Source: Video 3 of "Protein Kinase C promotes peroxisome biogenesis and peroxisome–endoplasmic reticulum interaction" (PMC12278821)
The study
The authors look for kinase signalling that controls peroxisome number in human cells, and ask whether protein kinase C (PKC) activity has any bearing on the relationship between peroxisomes and the endoplasmic reticulum (ER).

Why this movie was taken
It is one of three untreated control movies (Videos 1-3), made for comparison with three movies of cells treated with the PKC inhibitor Go6983 (Videos 4-6). It shows live human U2OS cells in control conditions, with no inhibitor. Red is ER-mCherry, marking the ER; green is GFP-SKL, GFP with a peroxisome-targeting signal, marking peroxisomes. Both are overexpressed from plasmids. Single panel, live confocal time-lapse, two colours merged. Frames were collected one per 2 s and are displayed at 3 frames per second according to the caption; no clock is printed, and some frames in the file appear to be repeats. Scale bar 5 µm.

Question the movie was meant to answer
In untreated cells, where are peroxisomes relative to the ER, and how, if at all, do they move over tens of seconds?

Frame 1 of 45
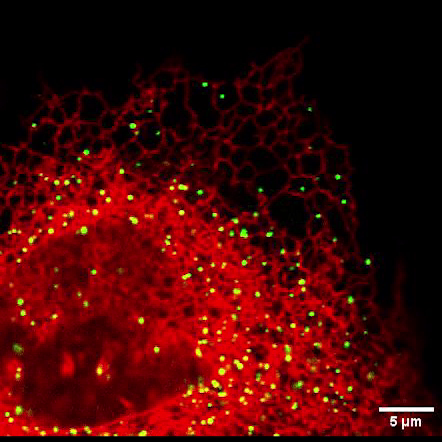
This U2OS cell spreads its ER from the nuclear envelope to the cell margin as one continuous membrane system, with peroxisomes scattered through it. ER-mCherry shows a dense perinuclear ER giving way to thin peripheral tubules, joined at three-way junctions into open polygons. GFP-SKL marks organelles that have imported it through the peroxisomal matrix pathway, so the well over a hundred compact puncta, with little diffuse cytosolic signal, indicate working import.

In other studies, ACBD5 on peroxisomes binds VAPB on the ER, a tether that supports lipid transfer and limits peroxisome movement. Most mammalian peroxisomes jiggle locally, while a minority run along microtubules. Kinases can tune the ACBD5-VAPB bond; whether PKC activity matters is the question here, and this untreated cell supplies the baseline.

Most peroxisomes now lie within the dense ER around the nucleus, mainly as separate spheres with a few doublets or short rods. There, overlap is nearly unavoidable and cannot prove contact. The sparse periphery is more informative: many peroxisomes sit on or beside a tubule, yet a few appear inside polygon openings. The puncta over the dim nucleus probably lie above or below it, or in nuclear folds. Motion and lasting attachment cannot be judged yet.

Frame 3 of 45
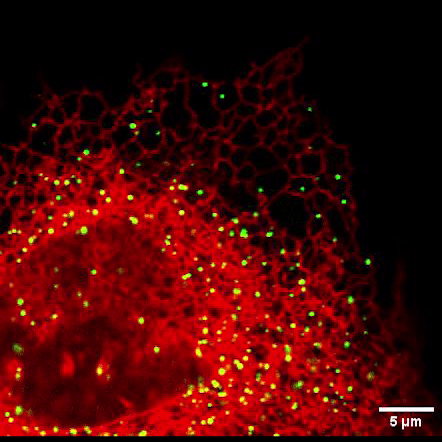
Neither the peroxisomes nor the ER visibly changed over this interval: the GFP-SKL puncta, including the few inside polygon openings at the periphery, hold their places, and every ER-mCherry tubule and three-way junction keeps its position.

This stillness should not be read as tethering. In other live mammalian cells, peripheral ER tubules waver and slide within a couple of seconds, and even a tethered peroxisome jiggles with its tubule. Here the free-standing tubules at the cell margin are as motionless as the peroxisomes, so these are most likely repeated images of a single time point, with little or no biological time passing. The peroxisomes' position relative to the ER therefore stands as first described, and whether those beside tubules stay attached, or those in the openings move more freely, remains untested.

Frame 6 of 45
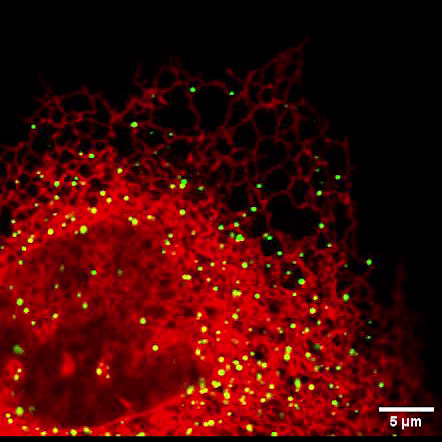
The cell is now remodelling its peripheral ER while most peroxisomes stay close to where they were. ER-mCherry tubules have slid and rejoined, so several polygons at the margin have new outlines and the largest opening has changed shape. This supports the earlier reading that the still frames were repeats. In other cells, such rearrangement comes from microtubule motors pulling tubules and from membrane fusion at junctions.

Peroxisomes in the dense perinuclear ER shift only by a fraction of a micron, and one close pair reorients in place, as expected for confined jiggling. Several near the outermost tubules move further. Of two at the upper margin, one already lay against the marginal tubule and shifts about 1.3 µm, probably to another part of the same network; the other lay about 0.5 µm from a tubule inside an opening and now sits beside one, about 1 µm away. Either the peroxisome or the tubule could have moved, and contact in one optical plane does not establish tethering.

Near the upper outer margin, a compact peroxisome is no longer at its place, and only fainter ones lie 1-2 µm away. It may have moved or left the focal plane; with this sampling, I cannot identify a directed microtubule run.

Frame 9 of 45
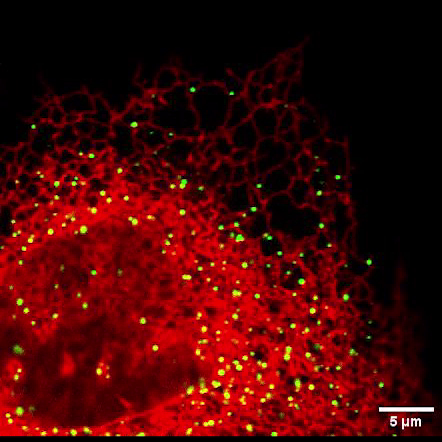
Neither the ER nor the peroxisomes visibly changed over this interval: the remodelled ER-mCherry polygons keep their outlines, the two GFP-SKL peroxisomes near the upper margin stay beside their tubules, and even the faint, out-of-focus peroxisomes over the nucleus keep the same brightness. Living tubules and jiggling organelles would be unlikely to hold so still together, so this is again most likely one time point repeated.

The pause is therefore no evidence that peroxisomes were captured by the ER after their earlier move, nor that they travel in a stop-and-go manner. If those moves of about 1-1.3 µm took a single 2 s step, their mean speed would be about 0.5-0.65 µm/s. In other work, peroxisome speeds above 0.24 µm/s were counted as microtubule-dependent (PMC5888202), but that cut-off cannot say whether these peroxisomes moved themselves or were carried by sliding ER; the next real time point can test whether they stay with their tubules.

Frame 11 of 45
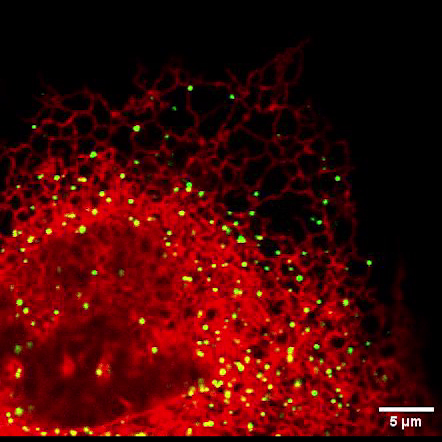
The peripheral ER is being remodelled again, and most peroxisomes near it move with or close to it rather than leaving. Along the largest opening, the tubule on its nuclear side has shifted or given way, so the opening extends further inward. A peroxisome pair at the base of that tubule has shifted in the same direction by roughly 0.8 µm, as if linked to the ER or pushed along with it. The two peroxisomes at the upper margin moved only about 0.3 µm and remain beside tubules, which suggests lasting association, although two time points cannot distinguish a tether from crowding.

The association is not uniform. One peroxisome on the far side of the large opening now seems separated from its tubule, and a neighbour outside it has moved about 1 µm. A faint peroxisome newly visible inside an upper opening may simply have entered focus. Peroxisomes in the dense perinuclear ER still mostly jiggle, and none shows a clear microtubule-type run.

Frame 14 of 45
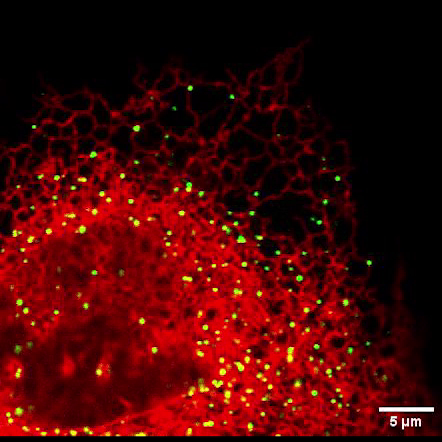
Neither the ER nor the peroxisomes visibly changed over this interval. The ER-mCherry tubules around the enlarged opening and the GFP-SKL peroxisomes beside or inside it all hold their places, as do the peroxisomes over the nucleus. Free peripheral tubules and dim, out-of-focus organelles would hardly stop together in a living cell, so this is most likely the same time point repeated. It therefore cannot show that the peroxisome pair has settled on the ER, or that the peroxisome apparently separated from its tubule is lastingly free.

The still stretches so far would fit about five repeats per real image. If so, each earlier rearrangement took one 2 s step, and the pair's shift of roughly 0.8 µm averaged about 0.4 µm/s. That speed would suit a peroxisome carried by a sliding ER tubule or pulled by a motor, so it does not distinguish them. The whole movie would then sample only about 16 s, enough for short-lived associations but not for long-term tethering.

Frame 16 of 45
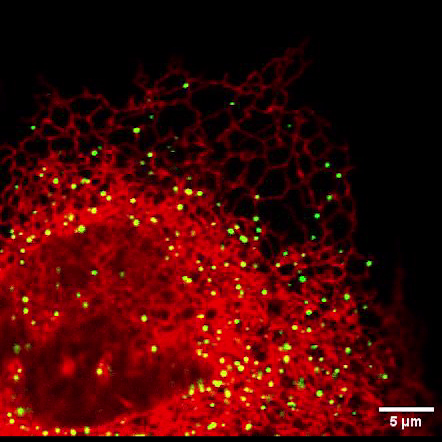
The peripheral ER rearranges again, and the peroxisomes respond unevenly. ER-mCherry tubules below the largest opening have shifted, so it now extends further toward the denser ER. Many peroxisomes there appear displaced by about 0.5-0.8 µm, yet one at the far right margin stays at the edge of the same ER loop, and the bright one in the ER just inside it barely moves. This restraint beside a changing network fits tethering, but does not prove it.

At the upper margin, one peroxisome remains on its tubule; its neighbour moves about 0.7 µm and dims, so its contact is uncertain. A faint peroxisome near the lower right margin sharpens, probably by moving into the focal plane. Deeper in the ER, a touching doublet now appears as two peroxisomes about 1 µm apart; independent organelles parting is as plausible as completed fission.

The change fits the five-frame rhythm, making it probably one 2 s step, too coarse to identify microtubule runs.

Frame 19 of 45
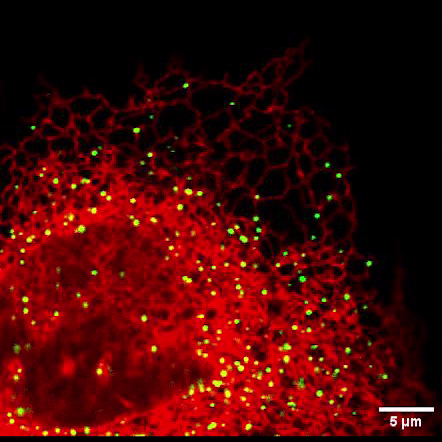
Neither the ER nor the peroxisomes visibly changed over this interval. The ER-mCherry tubules bordering the enlarged opening keep their outlines, and the GFP-SKL peroxisomes along its edge, at the right margin and over the nucleus all hold their places and brightness. This is most likely another repeat of one time point, as the five-frame rhythm predicts.

The stillness therefore does not show that the displaced peroxisomes have been recaptured by the ER, or that the two parted peroxisomes deeper in the ER will stay separate. The cell has probably been sampled at only four real moments so far, spanning about 6 s. Across those, most peroxisomes stayed close to the ER while its peripheral network changed shape, which fits tethering but also fits confinement among crowded membranes. The next real time point can test whether the peroxisome at the right margin keeps following its ER loop.

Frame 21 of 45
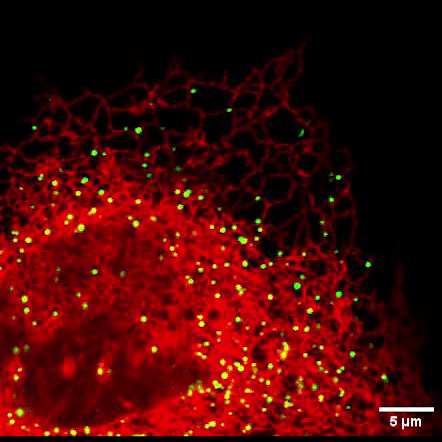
The cell is now redrawing its ER across the large opening, filling in space that the last steps had opened. ER-mCherry tubules fan from a junction within it to the denser ER; they may have grown, slid in or risen into focus, since 2 s (if the five-frame rhythm holds) cannot separate these.

Several peroxisomes keep a tubule as the network is redrawn. The one at the right margin again stays with its ER loop. The one on the opening's upper inner corner barely moves: the larger junction now lies about 1 µm away, but two other tubules meet within about 0.5 µm of it, so it keeps ER beside it even though the arrangement has changed. Two on the outer side of the opening shift by about 0.8-1.1 µm and now lie along a tubule, either carried with it or met by it.

Near the upper outer margin, a brighter, elongated peroxisome appears about 1.3 µm from an earlier dim one; it might be the same organelle in motion, but identity is uncertain. Deeper in the ER, the two peroxisomes that had parted lie together again, which favours neighbours moving apart and back over completed fission. Perinuclear peroxisomes otherwise mostly jiggle, so mobility still appears greater where the ER is sparse.

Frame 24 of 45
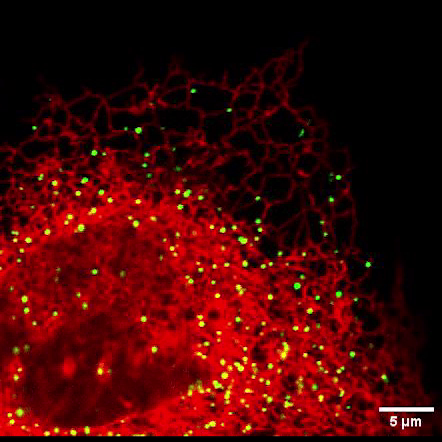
Neither the peroxisomes nor the ER visibly changed over this interval. The ER-mCherry tubules fanning across the large opening keep their shape, and the GFP-SKL peroxisomes along them, at the right margin and over the nucleus hold their places and brightness. This is most likely the same time point repeated again, as the five-frame rhythm predicts.

The stillness therefore does not show that the new tubules are stable, or that the two peroxisomes now lying along one have been captured by it. The elongated peroxisome near the upper outer margin also stays unresolved: it could be a short rod, two close organelles, or one that moved while being scanned. The cell has probably been sampled at five real moments, spanning about 8 s. Over these, peroxisomes in the dense ER mostly jiggled while some peripheral ones moved about 1 µm, so association with the ER is common but not shown to be lasting.

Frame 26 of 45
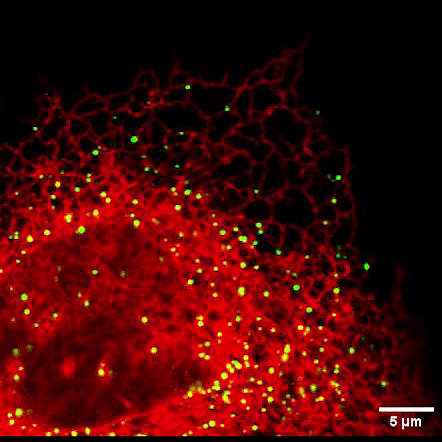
The cell dismantles the ER fan it had just spread across the large opening, so those tubules were short-lived or briefly in focus. ER-mCherry now outlines a rounded opening, bounded toward the denser ER by an arched tubule with short struts, a change best explained by tubules sliding and rejoining.

Several peroxisomes bordering this rearrangement shift only 0.2-0.7 µm, so they are not simply carried with every tubule. Of the two lying along a fan-side tubule, one remains nearby while the other is no longer identifiable, making lasting capture of both unlikely. The peroxisome at the right margin barely moves, but its ER loop is now indistinct, which weakens the earlier evidence that it follows that loop.

The elongated peroxisome near the upper outer margin has gone, and a small one appears about 2.3 µm farther outward, in line with its earlier streak. If they are the same, about 1.2 µm/s over one 2 s step suggests a microtubule run, the best candidate so far.

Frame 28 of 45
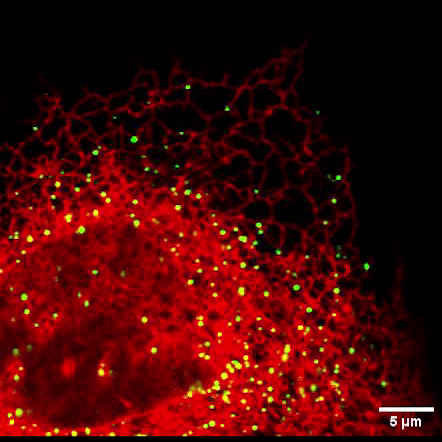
Neither the peroxisomes nor the ER visibly changed over this interval. The ER-mCherry arch and struts around the rounded opening keep their outline, and the GFP-SKL peroxisomes bordering it, at the right margin and over the nucleus hold their places. This is most likely another repeat of one time point, as the five-frame rhythm predicts, leaving six real moments spanning about 10 s.

The small peroxisome near the upper outer margin also stays put, but this does not show that a run ended there or that the ER captured it. A second real step in the same direction would strengthen the case for microtubule transport, whereas a return or random shift would weaken it.

Over the nucleus, one small peroxisome cluster coincides with a local ER-mCherry patch. This fits the earlier suggestion of a nuclear fold carrying ER and peroxisomes inward, although ER above or below the nucleus could look the same in one optical plane.

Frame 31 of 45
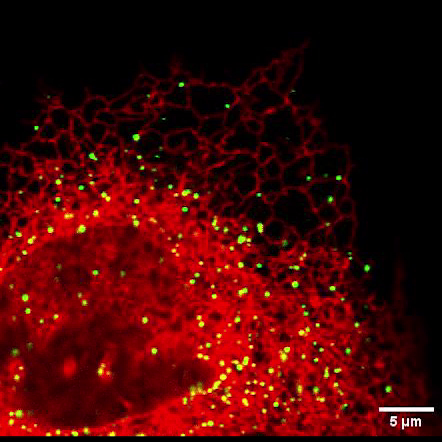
The cell rearranges its peripheral ER again, and one rearrangement extends a tubule between peroxisomes near the right margin. A bright peroxisome there stays in place; it already lay close beside the marginal tubule, and an ER-mCherry branch now also runs inward from it, past a dim neighbour to a newly visible peroxisome at its far end. The newly visible one may have moved about 2 µm from the blurred signal seen beside the bright one, or come into focus. New proximity can therefore arise when the ER moves, although a single plane cannot prove contact.

Below the large opening, the struts give way to a small rounded loop. At its inner edge, two neighbouring peroxisomes now form one elongated spot, probably because they moved too close to resolve; in other work mature peroxisomes, unlike mitochondria, do not fuse (PMC7041636). The outermost right-margin peroxisome again barely shifts.

The candidate runner is no longer at its place. A dim streak lies almost 3 µm away, back toward the tapered ER extension, but identity is unproven, so sustained outward transport is not confirmed. Peroxisomes over the nucleus still only jiggle.

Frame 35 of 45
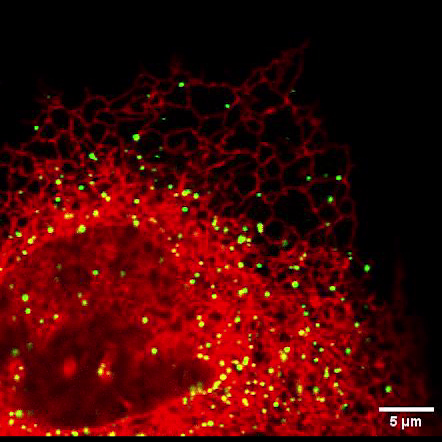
Neither the peroxisomes nor the ER visibly changed over this interval. The ER-mCherry tubule that arrived beside the stationary peroxisomes near the right margin, the small loop below the large opening and the GFP-SKL peroxisomes over the nucleus all hold their places, most likely because one time point is repeated, as the five-frame rhythm predicts.

The stillness therefore does not show that the newly arrived tubule has bound those peroxisomes, or that the two neighbours forming one elongated spot are joined. If they are only close together, they may separate at the next real step, whereas a stable tether to the tubule should keep the right-margin peroxisomes beside it as it slides. The cell has probably been sampled at seven real moments, spanning about 12 s. Over that time, proximity to the ER has been common, but individual peripheral contacts have often changed as either partner moved.

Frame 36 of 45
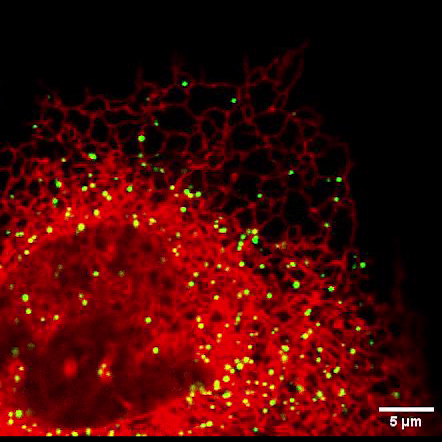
The cell reshapes its peripheral ER again while some peroxisomes keep their tubule and others lose it. The small ER-mCherry loop below the large opening has been redrawn, and the opening itself is narrower. Near the right margin, the bright peroxisome has barely moved and still lies on a tubule, as a tether predicts. Of its two neighbours, the dim one stays beside that tubule, whereas the third has gone, or is the one now about 1.6 µm further inward. Shared proximity therefore did not bind all three.

At the opening's inner edge, the elongated spot is replaced by two peroxisomes about 0.8 µm apart, and a bright spot beside it by a short row of three. Neighbours parting fits better than fusion, though exact identities are uncertain in this crowd; fission cannot be excluded.

The dim streak is gone, and a faint peroxisome lies about 2 µm nearer the nucleus. It might be the same organelle on an inward run, but perinuclear peroxisomes still mostly jiggle.

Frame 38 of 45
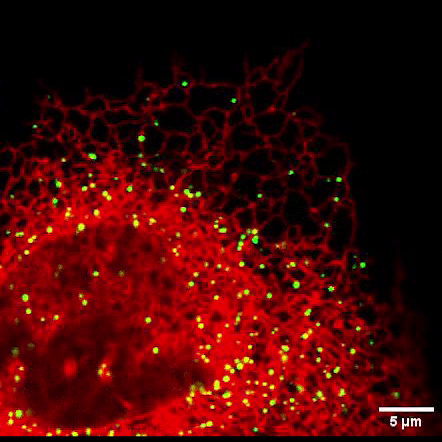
Neither the peroxisomes nor the ER visibly changed over this interval. The redrawn ER-mCherry loop below the large opening, the bright GFP-SKL peroxisome on its tubule near the right margin and the small cluster over the nucleus all hold their places, most likely because one time point is repeated again, as the five-frame rhythm predicts.

The stillness therefore does not show that the bright peroxisome's contact is firm, that the two peroxisomes at the opening's inner edge have parted for good, or that the possible inward runner has stopped. The cell has probably been sampled at eight real moments, spanning about 14 s. Across them, peroxisomes in the dense ER have mostly jiggled, while peripheral ones have kept, lost or gained a neighbouring tubule from one step to the next. If the bright peroxisome is tethered, it should follow that tubule when the ER next rearranges; if it stays put while the tubule leaves, something else is holding it.

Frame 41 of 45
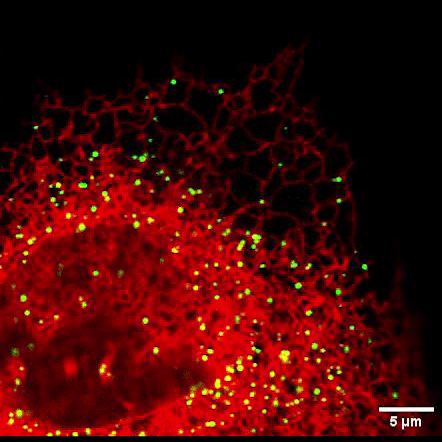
The cell reshapes its peripheral ER again, and several peroxisomes move with it. Below the largest opening, ER-mCherry tubules redraw as a broad arch, and a peroxisome that lay among faint tubules shifts about 0.6 µm and now sits at a clear tubule junction. The two at the upper margin shift 1-1.5 µm in roughly the same direction and stay near redrawn tubules, which fits being carried by ER but also separate transport.

The tether test is inconclusive: the bright peroxisome near the right margin stays put, but so does its local tubule. Its dim neighbour now touches it. The peroxisome that may have left this tubule now probably lies another 1.2 µm inward, in roughly the direction of its last shift, so it is a second candidate for a directed run.

At the opening's inner edge, the parted pair and row of three regroup into tight clusters, making reversible crowding likelier than fission.

The faint candidate runner may lie about 1.5 µm further inward (about 0.75 µm/s if 2 s passed). This fits microtubule transport only weakly, because faint peroxisomes near the upper outer margin have changed place at every real step and their identity is unproven. Peroxisomes over the nucleus still jiggle.

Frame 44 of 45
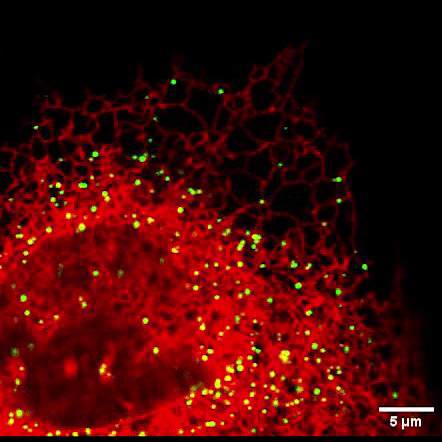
Neither the peroxisomes nor the ER visibly changed over this interval. The broad ER-mCherry arch, the peroxisome at its tubule junction, the regrouped clusters at the opening's inner edge and the peroxisomes over the nucleus all hold their places, most likely because one time point is repeated. The stillness therefore does not show that the clusters are stable, or that the candidate inward runner has stopped.

The cell has probably been sampled at nine real moments, spanning about 16 s. Over these, peroxisomes in the dense ER mostly jiggled, while in the sparse periphery many stayed beside tubules and others shifted by about 1 µm or changed neighbours as the network rearranged. Frequent ER association with limited mobility fits tethering such as ACBD5-VAPB, but crowding could contribute, and one optical plane cannot prove contact. This control alone says nothing about PKC; that needs the Go6983 movies, compared by quantified contact and displacement.

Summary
This U2OS cell keeps a continuous ER, with sheets and dense mesh around the nucleus and a tubular network at the margin, and holds over two hundred detectable import-competent peroxisomes in and around it. The file contains nine distinct images, each repeated five times, so it spans about 16 s. At every step the cell redrew peripheral ER polygons. The largest opening grew inward (about 4-6 s), was crossed by a fan of tubules (8 s), became a rounded gap (10 s) and was bordered by an arch (16 s).

Peroxisomes in the dense ER and over the nucleus mostly jiggled, by a median of about 0.2 µm per step; in the sparse periphery the median was about 0.4 µm, with some steps of 1-1.5 µm. From other work, ACBD5-VAPB tethering limits peroxisome movement (PMC5294785) and motors drive occasional runs (PMC5888202); neither was measured here. The number of detected peroxisomes showed no clear trend (221-236).

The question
The movie answers partly. Most peroxisomes lie within or beside the ER throughout. In the dense region overlap is unavoidable, so the margin is more telling: about 93% of peroxisomes there lay within 0.3 µm of ER, against about 79% of random positions nearby, so association exceeds chance only modestly at this resolution. Most movement is confined; larger peripheral shifts accompany ER remodelling (frames 6, 11, 16, 41), and possible directed runs are rare (frames 26, 36, 41). A few peroxisomes lie briefly in openings (frames 11, 16).

One optical plane cannot prove contact, the network is dense enough for an unmoved peroxisome often to meet redrawn ER, and 2 s sampling leaves identities uncertain. The movie does not test PKC; that needs quantified comparison with the Go6983 cells.

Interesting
1. Peroxisomes can stay beside ER whether still or mobile. A bright one near the right margin stays within about 0.2 µm of its start beside a fairly stable marginal tubule, while one at the upper margin probably ends almost 3 µm away yet is next to a tubule at every time point (frames 1-44). The proximity is fairly certain; a tether is a guess, since cytoskeleton could hold or move both. Image contact sites and microtubules together, and deplete ACBD5 or VAPB.

2. Neighbouring peroxisomes merge into one spot, part and regroup, at the opening's inner edge (frames 31, 36, 41) and deeper in the ER (frames 16, 21). Transient crowding is likelier than fusion or fission; moderately sure. Use fast super-resolution imaging and photoactivate single peroxisomes to follow their identity.

3. Near the upper outer margin, small peroxisomes change place by about 1-3 µm at each step, outward and then back (frames 6-41). They may be one or several organelles switching between kinesin and dynein, less tethered ones, or ones crossing the focal plane. Confidence is low. Image several planes at 10 frames per second with labelled microtubules, then use nocodazole or motor inhibition.

